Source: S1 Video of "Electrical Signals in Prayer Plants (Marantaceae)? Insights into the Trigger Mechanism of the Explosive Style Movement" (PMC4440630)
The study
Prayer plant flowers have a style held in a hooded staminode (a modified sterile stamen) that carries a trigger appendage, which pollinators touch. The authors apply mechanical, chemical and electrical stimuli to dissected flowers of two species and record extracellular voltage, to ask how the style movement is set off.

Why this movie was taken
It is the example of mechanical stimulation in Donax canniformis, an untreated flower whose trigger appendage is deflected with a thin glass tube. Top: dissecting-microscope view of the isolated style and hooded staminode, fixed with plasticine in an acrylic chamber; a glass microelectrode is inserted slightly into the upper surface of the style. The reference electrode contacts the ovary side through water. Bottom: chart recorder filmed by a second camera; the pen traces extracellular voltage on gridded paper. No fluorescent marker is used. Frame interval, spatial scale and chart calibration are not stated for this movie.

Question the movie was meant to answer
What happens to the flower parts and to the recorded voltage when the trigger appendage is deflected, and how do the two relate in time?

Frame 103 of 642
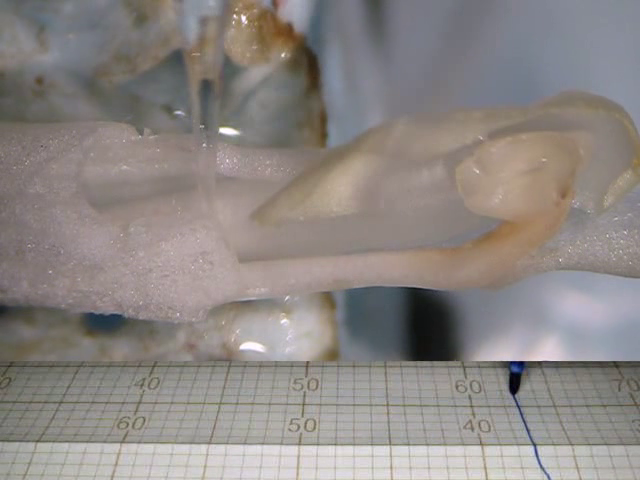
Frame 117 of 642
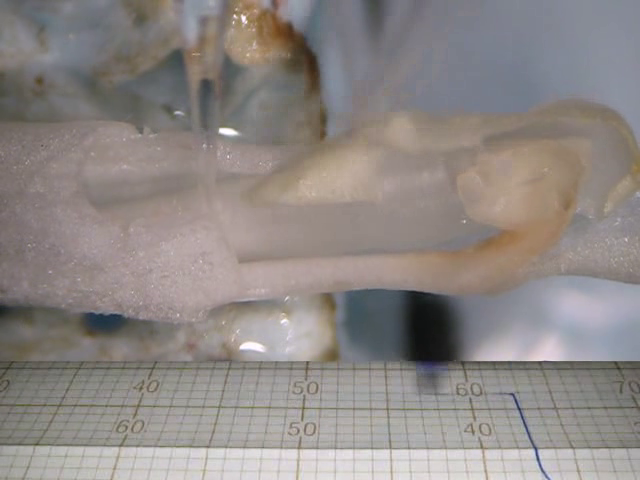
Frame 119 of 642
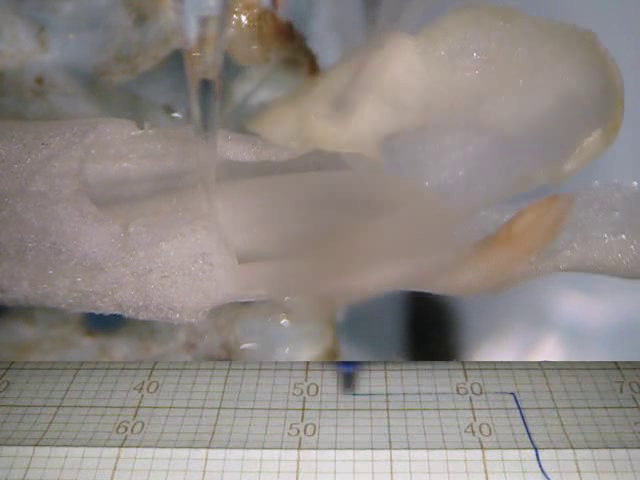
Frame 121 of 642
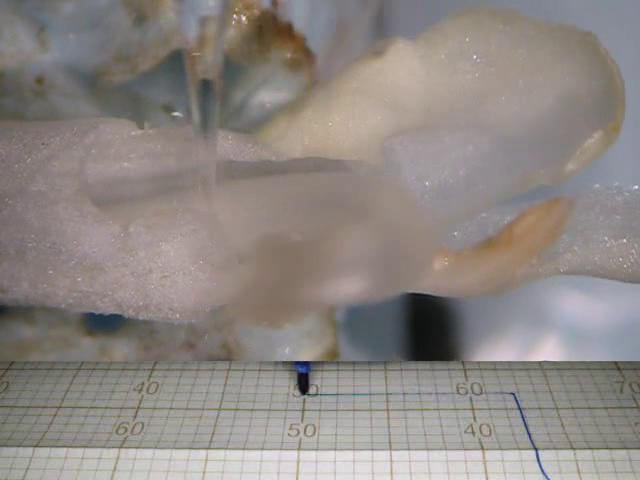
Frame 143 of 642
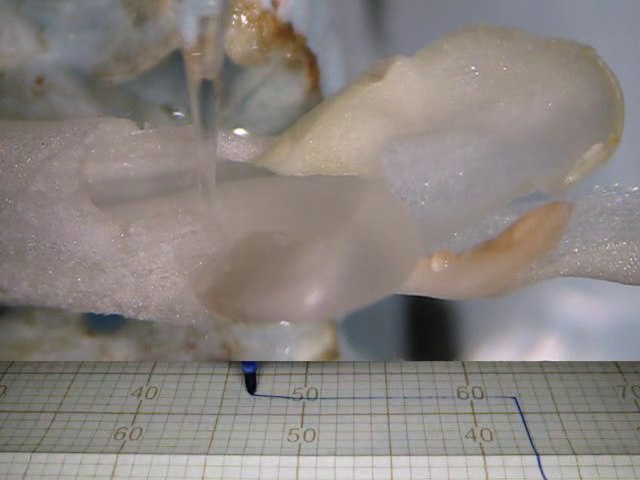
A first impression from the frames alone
A sizeable part of the voltage swing is already drawn while the style is still held in the hood. Seen: at frame 115 the appendage has just begun to tilt and the pen takes a first tiny step. By frame 117 the pen has covered very roughly a quarter of its eventual excursion, yet the style end is still bent into the hood and only slightly shifted. The curl appears only at 119-121. Inference: electrode-site voltage may respond to loading of the appendage or the first slip of the hood, before the curl itself. Recorder lag would place the true voltage even earlier, so it strengthens the point; a camera offset of one or two frames could erase it. It also contrasts with the order described in the notes for the Goeppertia companion movies, where the pen follows movement. A lead would still not show that voltage causes release, because strain travels through tissue very quickly.

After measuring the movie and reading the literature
Voltage-first order cannot be trusted at this timing
In the one Donax flower filmed with a voltage trace, the pen has covered about a quarter of its swing while the style tip is still in its hood, but tip and hood have already begun to slip, the two cameras have no shown common clock, and both other voltage movies show movement first, so a voltage lead is not established.

A prayer-plant style is held bent in a hooded staminode and springs free when the trigger appendage is pushed. The first reader saw the voltage pen well on its way while the style was still in the hood. The test that would settle this, a clock shared by both cameras, does not exist for these files, and only one mechanical Donax event was filmed with a chart.

In that event the pixels partly agree. The pen makes a real but tiny step at frame 115 (1.7 px; noise SD 0.15) and has covered 27% of its swing by 117. The style tip is then still inside the hood. But tip and hood, still up to 115, are each displaced about 7 px at 117: slip has begun. The main stroke and the slip share one two-frame interval, and the remaining lead is half a percent of the swing. The pen's nearly constant speed suggests a recorder limit, so its travel is a poor guide to how much voltage had developed (inference).

The order reverses in 2 of 2 other chart movies. In S2 the tissue has changed at 503 with the pen unmoved, and is 91% changed at 505 with the pen 49% along. In S4 the tissue is 74% changed at 813 and the fast stroke comes at 815. These are Goeppertia under other treatments, so they do not disprove a Donax lead; the lag there could be real. Two cameras were combined afterwards with no sync described, and Fig 3 shows none. The chart half stalls at 113 and jumps at 115, in a rhythm later shared by the pen; held frames would explain this, but so would a stepping paper drive with pen friction, and the rhythm is not seen in the flat pen before the event. Movement in this family can last only 0.03 s, so a few frames decide the order.

Some evidence favours a strain response. In the one narcotised S4 flower the pen shifts by about 4 px just after a jerk of the tube, and creeps about 5 px as the hood is pulled, before release. Tissue voltage and electrode movement cannot be separated. In S1 the pen only drifts while the tube works near the appendage.

The nearest paper is the source itself: it calls the response immediate or simultaneous, reads it at 0.5 s, and infers that voltage follows movement. I judge alignment or frame-timing error most likely, about 65%; the offset itself was not measured, and nothing here overturns or newly supports the paper's order.

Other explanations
(1) Voltage responds to loading of appendage/hood or first slip, before the curl (about 20%, counting real tissue voltage and electrode movement together). For: in S4 (1 narcotised flower) the pen moves from 660.3 to about 656 px at 573-583 just after a tissue/tube jerk at 573-575 without release, then creeps about 5 px between 769 and 813 while the hood is pulled, out of about 28 px in all (quiet-period SD 0.26 px). Against: there too the pen follows the jerk by a few frames; in S1 it only drifts (516.6 to 516.4 px, frames 105-113) while the tube works near the appendage, though exact contact is not resolvable. Needed and not runnable: clamped style, graded deflection, dead flower.
(2) Real coincidence with correct alignment, slip and voltage both starting at 115-117, the 1.7 px step being within exposure timing (about 12%). For: checks. Against: the step exceeds pen noise.
(3) Voltage triggers release (about 2%). Against: electrical pulses and local chloroform did not release the style, and after narcosis it stayed until the hood was removed.
(4) Compression artefact at 117 (about 1%): block noise is visible near the tube, but the head and hood shifts are coherent.

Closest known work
PMC4440630 (opened), nearest: same experiment, same fast step at release; describes it as immediate or simultaneous, with no frame-level timing. Left as new: only the frame-level reading, which does not establish a lead.
PMC6309734 (opened by passages): same family; style movement lasts 0.2-0.03 s, elastic energy, mechanical release accepted; no voltage timing in the passages read. 
PMC3991735 (abstract opening only): bending of tree shoots makes rapid pressure pulses; no flower and no voltage in what I saw.
PMC7351144 (abstract opening only): flytrap hair deflection correlated with action potentials that lead to closure; different system.

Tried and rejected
Colour-threshold pen detector failed, replaced by a blue-excess centroid. S2 pen tracking first locked on to the drawn line and crops were ambiguous; tracking the pen body in a check replaced them. First paper-motion script crashed, rerun in a check. Even frames unavailable. Template matches on appendage and style base followed the moving tube and are not used. Paper position as a corrected clock (SD 2.8 frames) was not used: a stepping drive is possible. No papers found on strain-evoked voltage preceding movement in Marantaceae.

